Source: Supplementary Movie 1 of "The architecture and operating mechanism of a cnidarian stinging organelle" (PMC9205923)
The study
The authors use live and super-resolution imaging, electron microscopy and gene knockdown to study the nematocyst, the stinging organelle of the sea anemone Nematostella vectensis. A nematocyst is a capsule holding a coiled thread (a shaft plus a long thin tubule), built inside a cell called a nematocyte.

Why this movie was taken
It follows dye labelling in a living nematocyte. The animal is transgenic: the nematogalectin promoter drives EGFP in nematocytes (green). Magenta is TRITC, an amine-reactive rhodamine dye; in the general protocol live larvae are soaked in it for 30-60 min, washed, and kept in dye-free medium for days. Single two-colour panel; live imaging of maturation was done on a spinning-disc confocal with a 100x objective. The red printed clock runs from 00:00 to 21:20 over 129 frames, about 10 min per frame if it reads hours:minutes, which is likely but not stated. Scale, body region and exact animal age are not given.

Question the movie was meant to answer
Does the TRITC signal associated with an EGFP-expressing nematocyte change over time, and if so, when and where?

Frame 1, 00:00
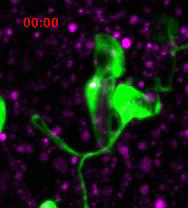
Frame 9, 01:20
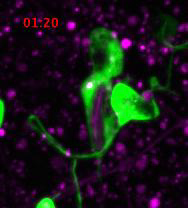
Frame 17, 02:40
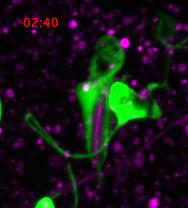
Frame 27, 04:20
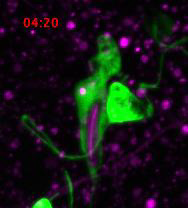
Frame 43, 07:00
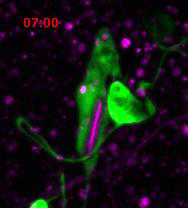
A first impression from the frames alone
Several parallel TRITC streaks resolve into a single narrow line. Until about 05:40 the capsule shows weaker lengthwise streaks in a broad band; by 06:10-07:00 it shows one narrow line with dim margins. This could be shaft filaments being wound or compacted into a rod after dye binding. The shaft of this organelle is known to be built from three coiled filaments, so parallel streaks may be a diffraction-limited trace of unpacked filaments. The summed signal also rises, so assembly and label gain may overlap. Capsule walls seen with the axis are the main alternative.

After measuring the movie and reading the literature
One line brightens; streaks not shown to merge
In this one sea anemone stinging cell, a single central line of dye is already there in the first frames and grows brighter, and the streaks around it cannot be told apart from a video-compression pattern lying over a dim capsule.

The nematocyst shaft is a rod of coiled, lamellar filaments. The first reader saw parallel TRITC streaks give way to one line by 06:10-07:00 and suggested that filaments were being wound together. I asked whether many lines become one.

This is one cell in one movie, with no z-stack and no uncompressed file. None of five other movies opened shows maturation.

Straightened along the capsule and averaged, TRITC gives one peak in 56 of 56 frames. The peak rises from 53 to 196 grey levels by frame 54 while the margin rises from 30 to 60. Median core width stays between 4.2 and 5.0 px with no step near 06:00. The broad look before 02:00 fits a weak line over a dim band. A line of fixed width fits nearly as well in most groups, though worse in frames 44-56.

Some measurements lean the other way. Short segments show extra peaks only early, 12 of 136 against 0 of 88, and raw-row peaks fall from 2.38 to 1.74. The reader therefore saw something measurable, but weak and confined to the dim frames.

Its likeliest source is compression. Block traces are strong, and recompressing a synthetic single line adds false parallel peaks. Fine texture beside the line follows the pixel grid rather than the tilted capsule in 46 of 46 frames tested, also in the EGFP channel. That test has poor power: it reads the pixel grid even on the visible core in 27 of 27 early frames and missed most added lines. It shows that the grid pattern dominates, not that real lines are missing. The profile control is better, splitting two added lines 5 px apart but not 4 px. Simulated stripes were weaker than the real ones, so faint tubule folds remain possible.

The source paper covers the real part. Basitrich threads take up TRITC only after invagination. Supplementary Fig. 1a shows dim cells with an axial line or wavy lines, and bright shafts still flanked by tubule streaks, so streaks there are not an early stage that vanishes. In Supplementary Figs 3-4 the arrowed maturing capsules have little or no TRITC. Separated filaments are shown on eversion. In Hydra a tube protein condenses onto the thread over 6-7 h, an earlier and different process.

Seen: one line brightens. Inferred: the streaks are mostly compression, perhaps with tubule folds. Untested: winding below about 4-5 px. Filament compaction is not supported.

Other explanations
1. Real dim tubule folds beside the shaft, later outshone. For: Supp. Fig. 1a has a dim capsule with several wavy lines and bright capsules with tubule streaks; extra segment peaks are early only, 12 of 136 vs 0 of 88. Against: mean profile single in 56 of 56. Main cause about 0.17; a minor contribution is quite possible (about 0.5).
2. Shaft filaments compacting after dye binding. For: half-height width and fitted core (5.0 to 4.3 px) drop over frames 1-12. Against: core returns to 4.7 px at frames 17-22 and 29-35, with no change near 06:00; in the paper separated filaments are shown on eversion. About 0.03.
3. Two capsule walls. For: a dim labelled band exists. Against: no pair of peaks in 56 of 56 mean profiles within 7 px of the axis, while added lines at +/-5 px were split. About 0.03.
4. Focus or motion: frames 11-12 are distorted, but this cannot make a trend over 50 frames. About 0.02.
Tilt as the reason the stripes fade: TRITC raw-row peaks fall with tilt (rho -0.43) but EGFP ones rise with it (+0.53), so I do not claim tilt as the reason.

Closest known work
PMC9205923 (source, opened): nearest. Same dye and cell type, reports late labelling after invagination and a coiled, compressed shaft; does not measure brightness or width over time.
PMC10014300 (Hydra, opened in passages): NOWA-GFP condenses onto the invaginating tube over 6-7 h, stylet apparatus forming at about 7 h. Same: a component gathers on the thread in a live movie. Differs: species, protein fusion, earlier stage.
PMC3145756 (Nematostella cnidom, opened in passages): minicollagen antibodies mark developing, not mature, capsules; no shaft time course.
PMC10548089, PMC13345560: openings only, not opened.
Left as new: only a rough brightening curve for one cell.

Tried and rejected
Raw-row peak counts as a streak count: rejected, since compression alone adds peaks. The high-pass stripe score of a check includes the line itself, so its late rise is not used. A step at frames 34-37: none. Texture orientation as proof against real lines: failed its own positive control. Tilt as the reason stripes fade: EGFP trend is opposite. Frames after 56: not used, the field jumps.

